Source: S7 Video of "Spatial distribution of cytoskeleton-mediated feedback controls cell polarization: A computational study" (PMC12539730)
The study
The authors use computer models of a signalling network (Ras, PIP2, PKB) coupled to the actin cytoskeleton to ask how feedback from the cytoskeleton affects cell polarity, and compare the models with living Dictyostelium and neutrophil-like cells.

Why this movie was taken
It is one of several perturbation experiments; here the drug Latrunculin B, an inhibitor of actin polymerization, is used to remove cytoskeletal feedback. Cells are human HL-60 cells differentiated into neutrophil-like cells, filmed by confocal microscopy at a middle plane. Left, red: CRY2PHR-mCherry-KRas4B G12V ΔCAAX, a light-recruitable Ras construct (no light recruitment is mentioned for this movie). Right, cyan: LifeAct-miRFP703, which reports F-actin, same field. The caption says before and after addition; a "+Latrunculin B" label is printed in the later part (the figure legend says 5 µM and calls the cells pre-treated). Printed clock 00:00 to 11:40 (min:s), 101 frames, so about 7 s apart. Scale bar 5 µm.

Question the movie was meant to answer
Does Latrunculin B change the shape of the cells and the distribution of F-actin, and if so how and when?

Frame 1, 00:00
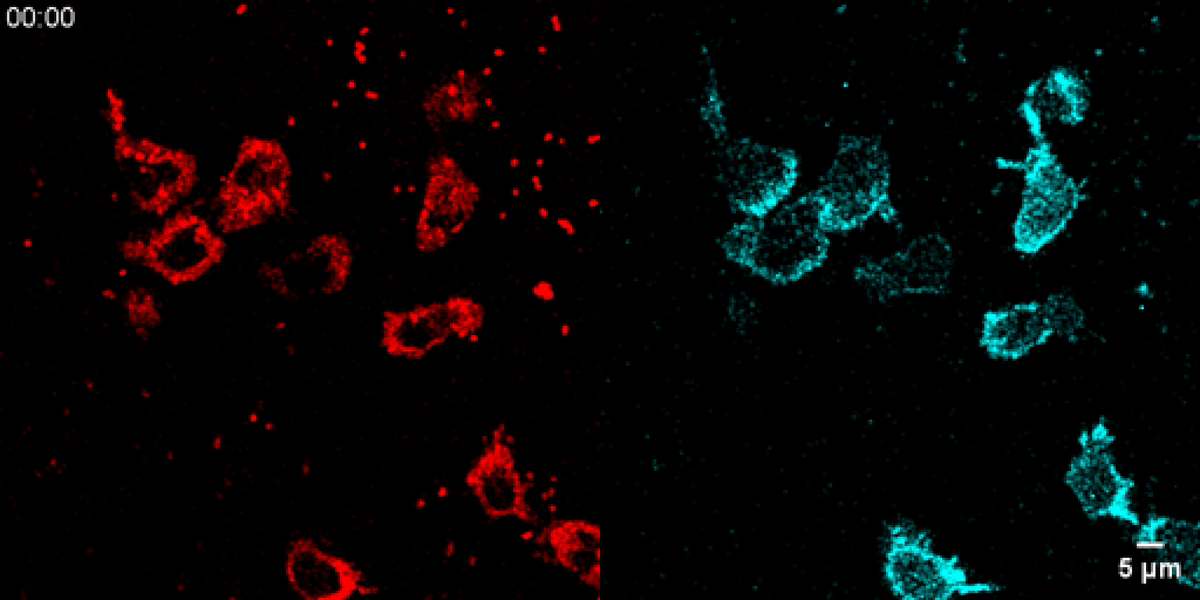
These neutrophil-like HL-60 cells are still polarized, with a working actin cortex under the membrane. In migrating neutrophils generally, Ras and PI3K signalling drives Arp2/3-branched actin at a protruding front, while actomyosin contracts the sides and rear. Actin in turn feeds back on the signals, and that loop is what the study wants to cut. Latrunculin B binds actin monomers so they cannot add to filaments; because cortical filaments turn over constantly, the existing network should then be lost within minutes.

No drug label is printed yet, so I take this as the baseline, although the legend's "pre-treated" leaves some doubt. LifeAct lines the cell edges unevenly: several cells concentrate F-actin along one side or end, and others carry it into narrow processes, possibly uropods or retraction fibres. Most cells are elongated or angular, as expected when filaments support an asymmetric shape. One still frame cannot tell which end leads. LifeAct brightness differs greatly between neighbours, probably through expression level, so each cell is best compared with itself.

The Ras construct lacks its CAAX membrane anchor and fills the cytoplasm around a dark centre, probably the nucleus. Without recruitment it serves here mainly as a marker of the cell body, not of Ras activity.

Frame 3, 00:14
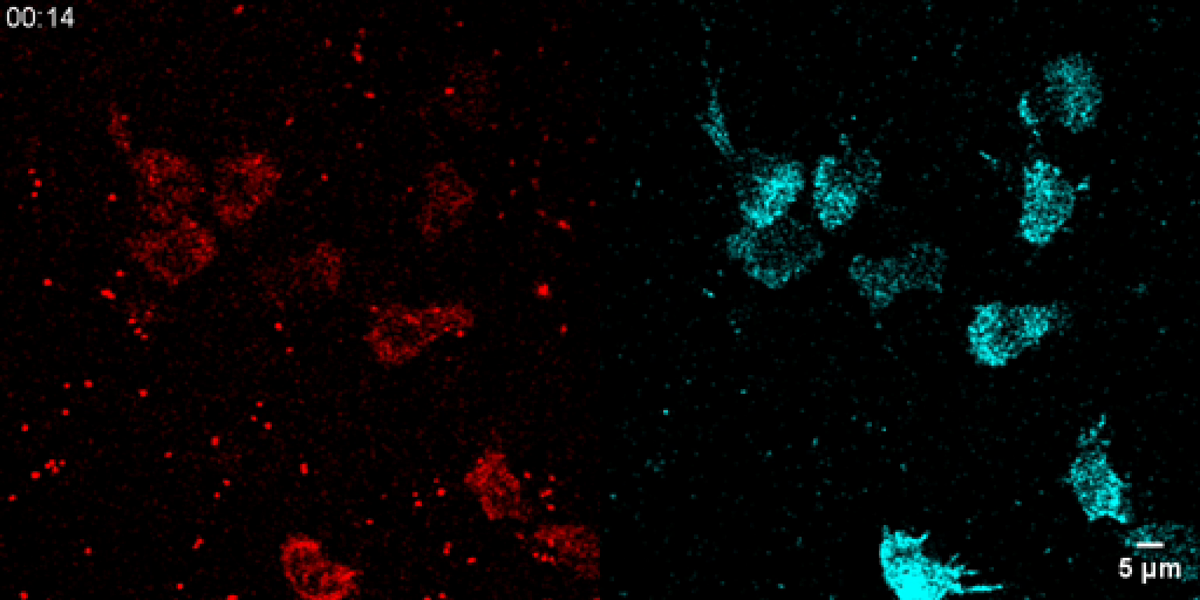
The optical section has probably moved, most likely toward the cells' underside, so I would not read this as the cortex dissolving. Over the last 7 s, LifeAct goes from a rim to a patchy signal across much of each cell's footprint, as expected if the section now grazes the cortex face-on. The Ras construct supports this: it dims in every cell and the nuclear shadow largely disappears, though Latrunculin should do neither directly, and a different set of surrounding particles comes into view. The cells keep their angular outlines, and the lowest one still carries F-actin-rich spikes. No drug label has appeared, but stage disturbance during drug addition could have shifted the focus; a very early drug effect is not excluded.

Before that shift, one cell in the upper cluster had already lost a short process, and its F-actin now favours the opposite side, probably ordinary protrusion turnover.

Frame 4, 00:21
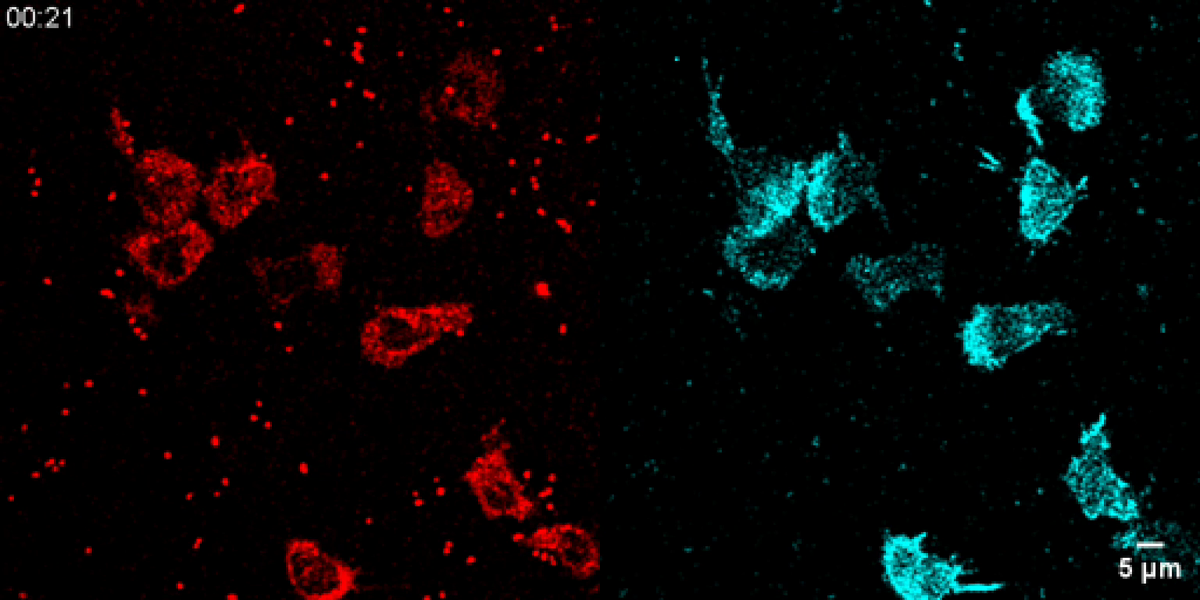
The cortical F-actin is intact, and these cells are still polarized. LifeAct again concentrates along edges, and the Ras construct brightens in nearly every cell as nuclear shadows return, so the section has probably moved partway back into the cell bodies. Such a quick, shared recovery supports the focus explanation for the 00:14 frame and argues against early actin loss. It also means the brighter LifeAct cannot be read as new polymerization.

The tapered cell in mid-field shows the polarity best: F-actin is dense at its broad end, which edges slightly outward, while the Ras construct extends into the narrow end. This suggests a broad actin-rich front and a trailing uropod, though 7 s is too short to confirm direction.

Thin LifeAct-rich spikes sharpen beside the two upper-right cells, with little Ras construct in them. They are probably filopodia or retraction fibres, narrow actin bundles holding little cytoplasm, and may simply have come into focus. No drug label is printed yet.

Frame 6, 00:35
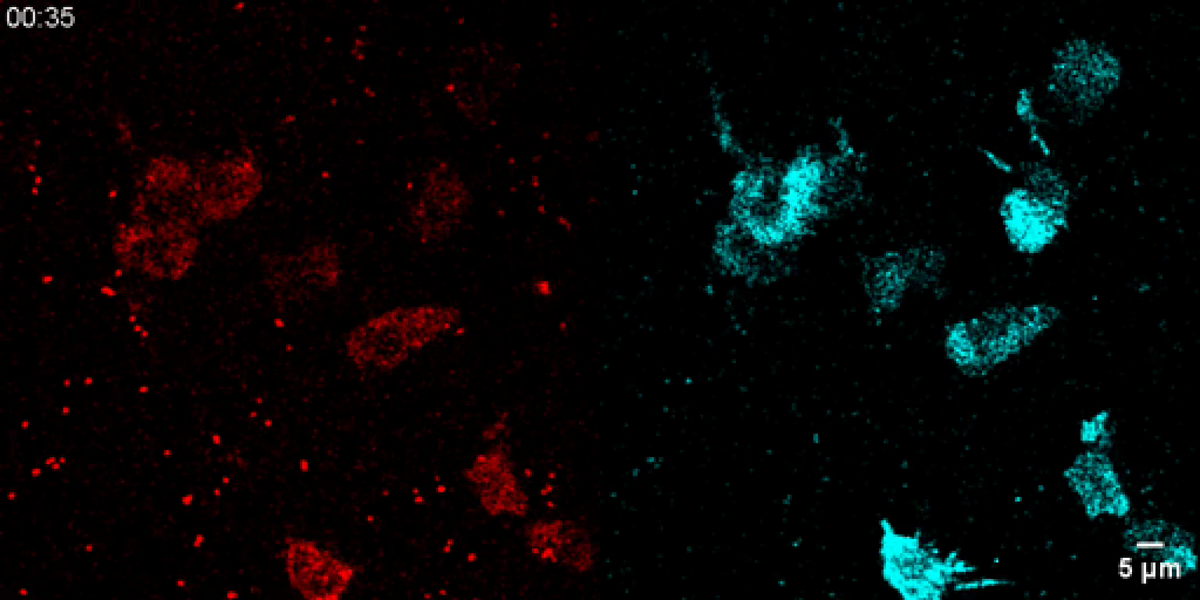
The cells are still migrating, so actin assembly and its coupling to movement are working. The tapered cell advances about 2-3 µm broad end first in 14 s, and its narrow end follows. This confirms the front-rear axis suggested at 00:21: actin probably pushes the front while contraction brings up the rear.

The second cell down on the right repolarizes most clearly. LifeAct concentrates at its lower-left end by 00:28, and by 00:35 that end has bulged outward while the opposite side fades, probably a new Arp2/3-driven protrusion. The section seems to drift toward the underside again, since the Ras construct dims and nuclear shadows weaken. That could exaggerate the patch, but the matching outward edge movement supports real actin reorganization.

The thin spikes near this cell stay in place as its body moves away, which favours retraction fibres stuck to the substrate over filopodia. No drug label or general F-actin loss has appeared.

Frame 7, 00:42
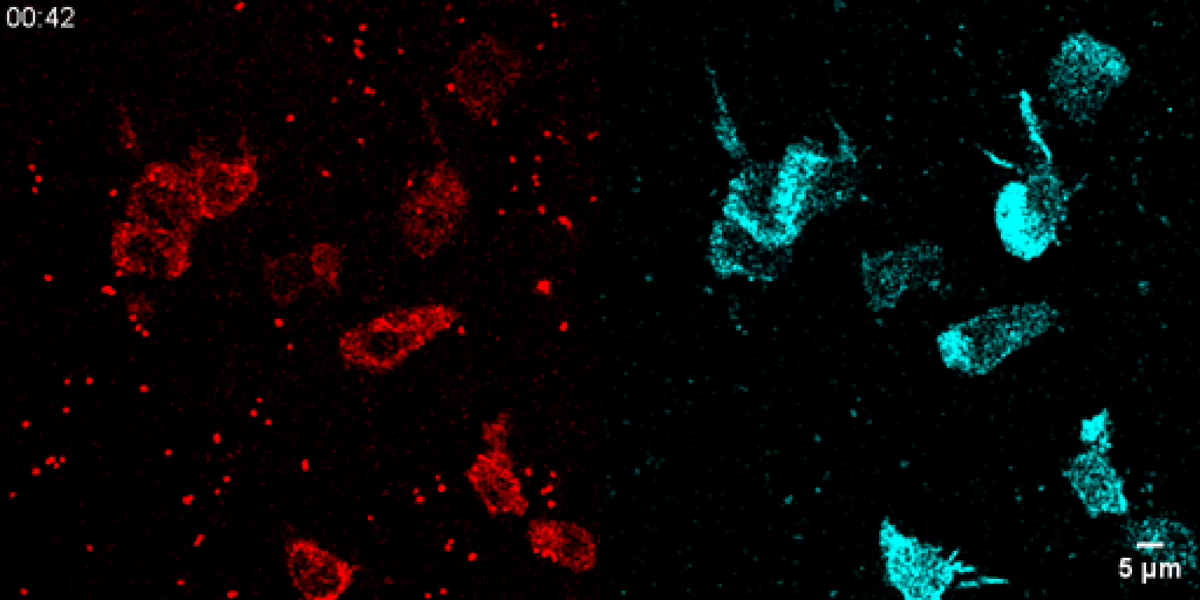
Both polarized cells keep building their fronts, so actin polymerization is still running. In the second cell down on the right, the F-actin patch has become a dense crescent along the left and lower edge, which advances about 1 µm, while the opposite side stays poor in LifeAct. The Ras construct brightens and nuclear shadows return, so the section has probably moved back up into the cell bodies. Because the crescent survives that shift, it is unlikely to be just a grazing view of the underside. A broad, smooth edge like this fits a lamellipod-like Arp2/3 network, though Arp2/3 is not labelled here.

The tapered cell packs F-actin into its leading tip, which extends about 1-1.5 µm while the tail barely moves, so the cell lengthens: protrusion briefly outpaces rear retraction. The topmost right cell gains F-actin at one corner, possibly a new protrusion, though the refocusing makes this less certain. The retraction fibres persist, and there is still no drug label or sign of actin loss.

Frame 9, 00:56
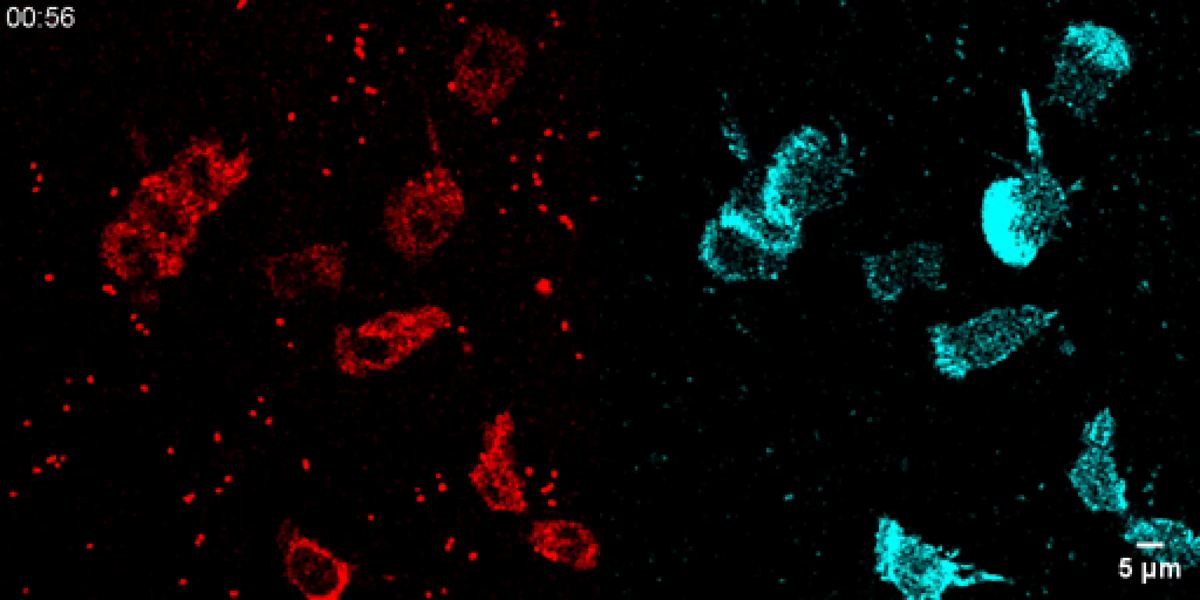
These cells are still assembling actin at self-organized fronts, and no drug label has appeared. The topmost right cell now confirms the protrusion suspected at 00:42: its F-actin spreads from one corner into a cap across the upper end, which moves outward about 2 µm while the lower side becomes LifeAct-poor. In the cell below it, the crescent widens and advances another 2-3 µm. The actin-poor side barely moves, so the cell broadens; a front that reinforces itself this way would fit Ras-actin positive feedback, though Ras activity is not reported here.

The tapered cell redistributes its F-actin: the compact leading patch becomes a wider, ragged edge that creeps forward about 1 µm. Its Ras-construct-filled tail pulls in about 2 µm, so the rear is catching up, probably by contraction.

The short retraction fibre fades, while the long one keeps its far tip fixed, consistent with adhesion. The fading is local, so it probably reflects detachment or focus rather than Latrunculin.

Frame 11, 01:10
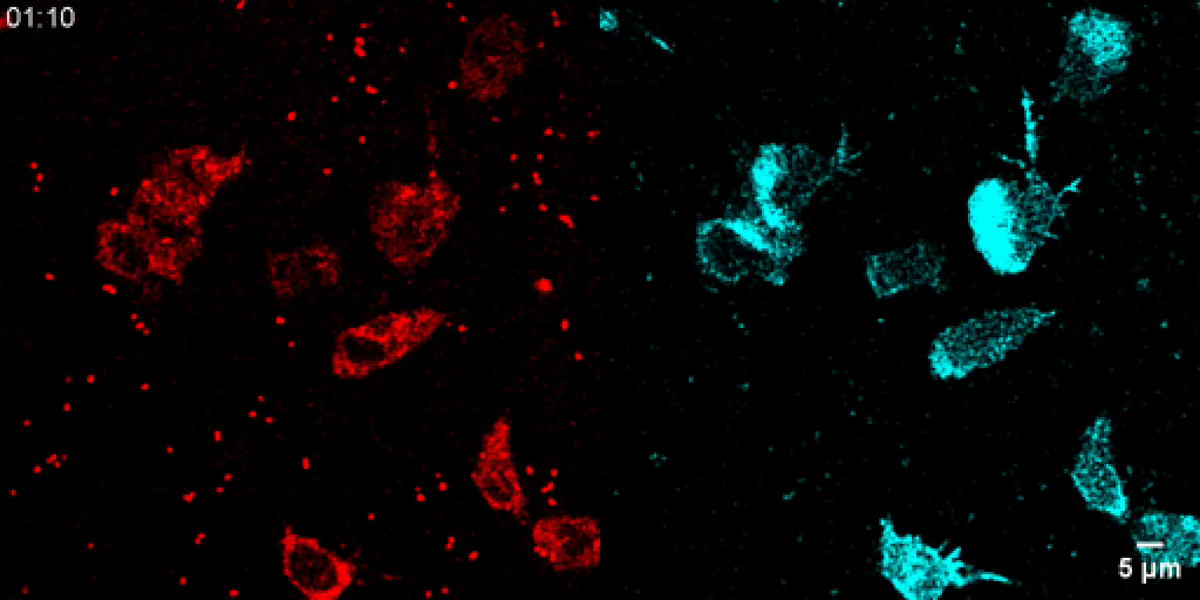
The cells are still turning actin assembly into movement, so there is no sign of Latrunculin action and no drug label yet. The second cell down on the right advances its F-actin crescent another 2-3 µm, and now its opposite side follows slightly, so broadening is giving way to movement of the whole cell. More thin LifeAct-rich strands appear on that trailing side while the long fibre's tip stays fixed, as expected if the rear peels away and leaves retraction fibres. The section dips toward the underside again by 01:10, which may exaggerate the crescent's width and these strands.

In the upper-left cluster, one cell concentrates F-actin on its left side, and that band shifts about 2 µm leftward as the opposite end narrows into branched strands, probably its rear.

The topmost right cell advances its cap about 2 µm more. The tapered cell nearly stalls: its ragged front smooths and its F-actin gathers at one corner, perhaps a local shift of assembly before it turns.

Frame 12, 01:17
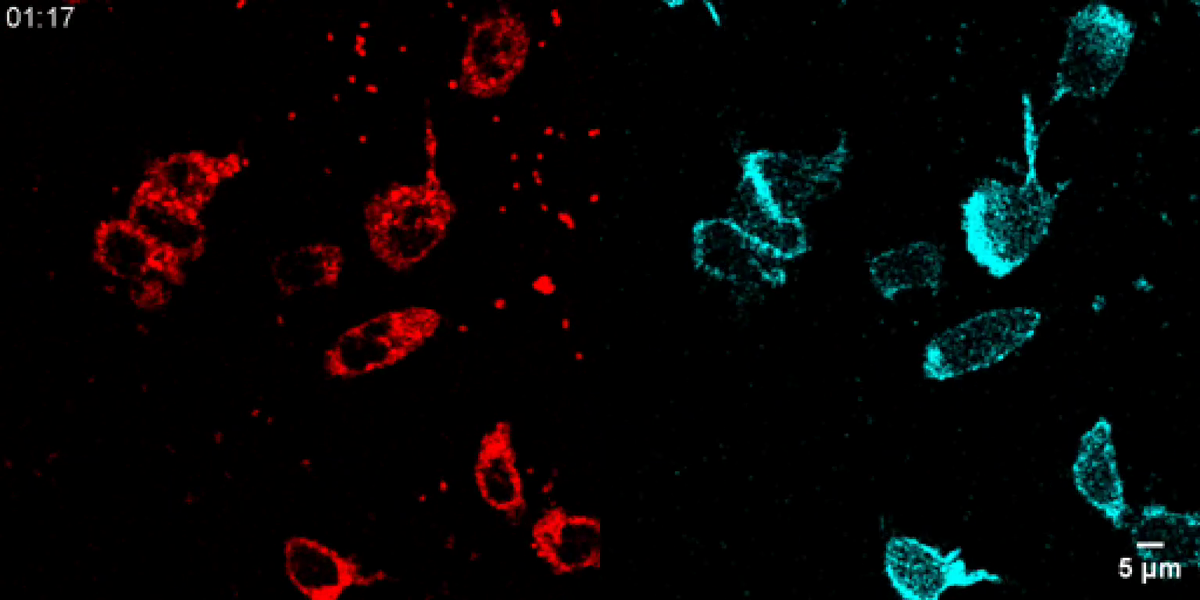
These cells still have an organized cortex and active fronts, with no drug label or evidence of Latrunculin action. LifeAct narrows from broad patches to rims in most cells while the Ras construct brightens and nuclear shadows sharpen, so the section has probably risen back into the cell bodies. This thinning is therefore not actin loss. The second cell down on the right keeps its crescent, narrower now, and its edge advances about 1 µm, consistent with continued assembly. Its long fibre contains some Ras construct, so it is probably a cytoplasm-filled tether; the finer strands fade as the section leaves the substrate.

The tapered cell nudges its F-actin-rich corner forward about 1 µm, while its pointed tail becomes blunt, through rear retraction or the focus change.

In the upper-left cluster, the bright band resolves into a thin line along the apparent boundary between two cells. My 01:10 reading of it as one cell's leading band is now less secure: it may be contact-associated cortex from either or both cells.

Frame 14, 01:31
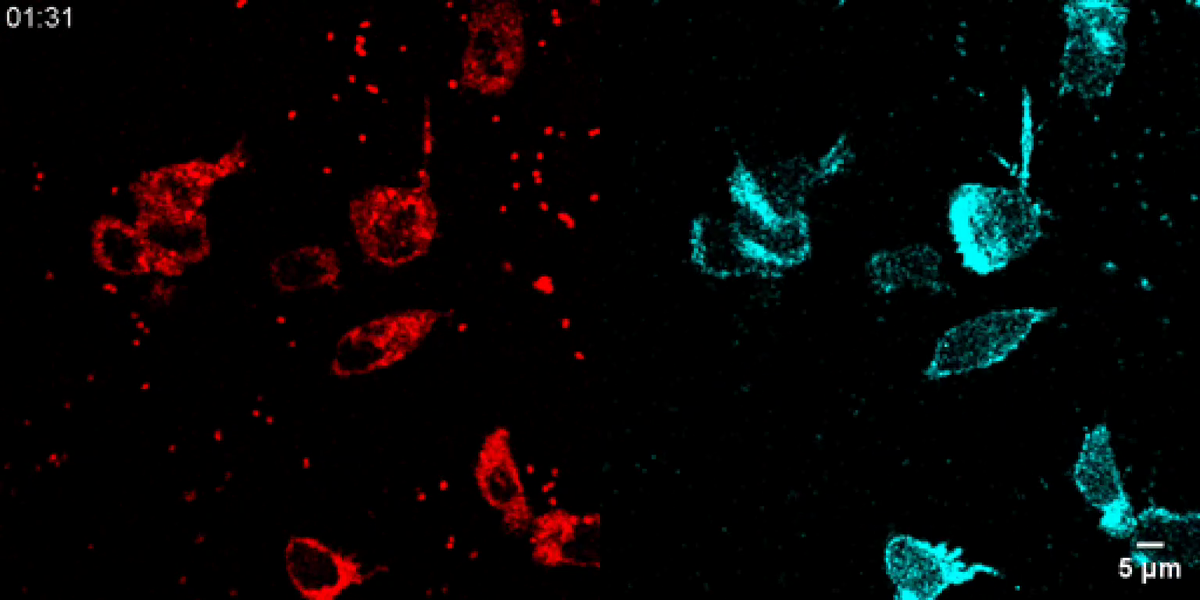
The cells are still building and relocating F-actin locally, with no drug label yet. The second cell down on the right carries its crescent forward another 2-3 µm, and its trailing side now follows by a similar distance. Front assembly and rear retraction are therefore well coupled, while the long tether's tip stays fixed.

The tapered cell does the opposite: its leading F-actin patch disperses within about 7 s, its front stops or slightly recedes, and its tail draws out to a point. Because its neighbours keep strong fronts, this is probably spontaneous front collapse rather than Latrunculin.

Near the lower right corner, one cell builds a dense F-actin bulge at its lower end, against its neighbour, probably a new protrusion or contact response. The section dips slightly, which may exaggerate its width.

In the cluster, the upper band broadens and shifts about 2 µm away from that cell's narrow tail, restoring some support for my leading-edge reading, though contact cortex remains possible.

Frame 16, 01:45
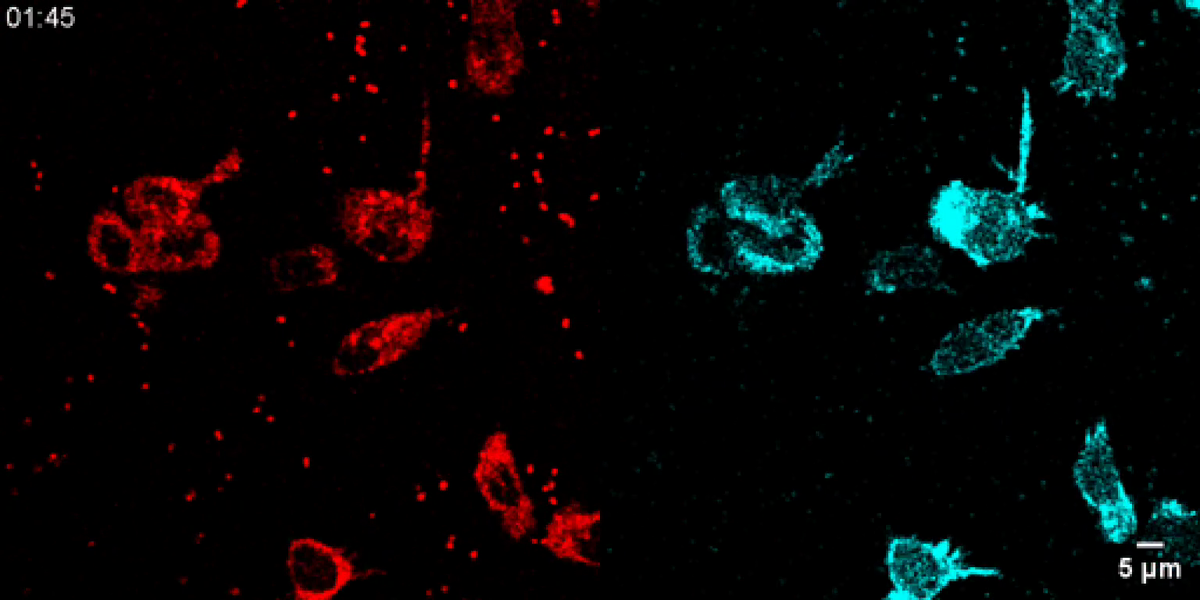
These cells are still polymerizing actin at sites they choose individually, with no drug label and no general loss. The second cell down on the right refocuses its front: F-actin leaves most of the lower crescent and packs into the upper-left side, advancing about 4 µm in 14 s. The Ras construct stops about 2 µm short of that edge, as expected if dense actin in a thin lamella excludes cytoplasm. Short spikes appear on its opposite side, probably new retraction fibres.

In the cluster, the upper cell's bright end shortens and rounds, while the band along the contact persists. This weakens my leading-edge reading and favours contact-associated cortex. The cell beneath extends about 2 µm the other way behind an F-actin rim.

The lower-right cell spreads its bulge into a longer cap as its neighbour withdraws about 3 µm. That probably reflects separation after contact. The tapered cell has not rebuilt its front, and the topmost cell's bright F-actin patch disperses. With strong fronts nearby, local turnover explains both better than Latrunculin.

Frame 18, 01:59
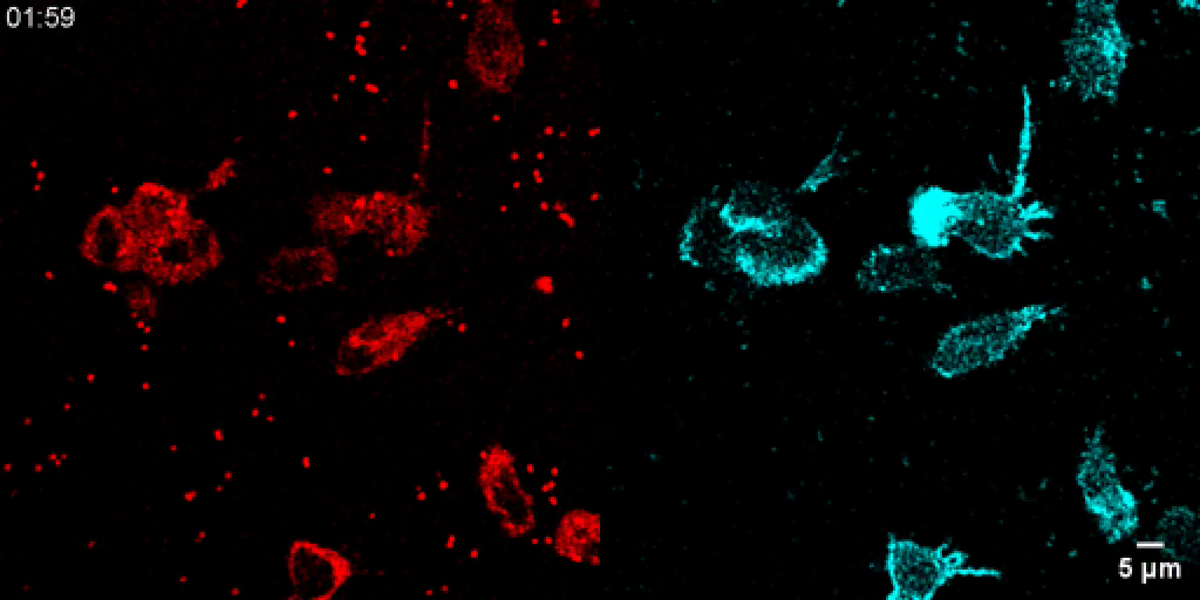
The strongest front is still growing, so actin polymerization is intact in these cells, with no drug label yet. The second cell down on the right pushes its dense F-actin lobe about 4 µm further in 14 s, while its main body barely moves and keeps retraction fibres attached behind. The cell therefore stretches into two lobes joined by a waist, and the lower crescent is almost gone, as if one front has won over the rest of the edge. The Ras construct now reaches nearly to the leading edge, so the cytoplasm-poor zone I noted at 01:45 was transient: cytoplasm has caught up with the protrusion.

In the cluster, the lower cell advances another 1-2 µm behind its F-actin rim, and the upper cell's tail loses its visible link to the body, through thinning or leaving the section.

The lower-right cell's cap becomes more diffuse, and its neighbour rounds up with weaker LifeAct, probably local retraction after separation. The tapered cell stays stalled.

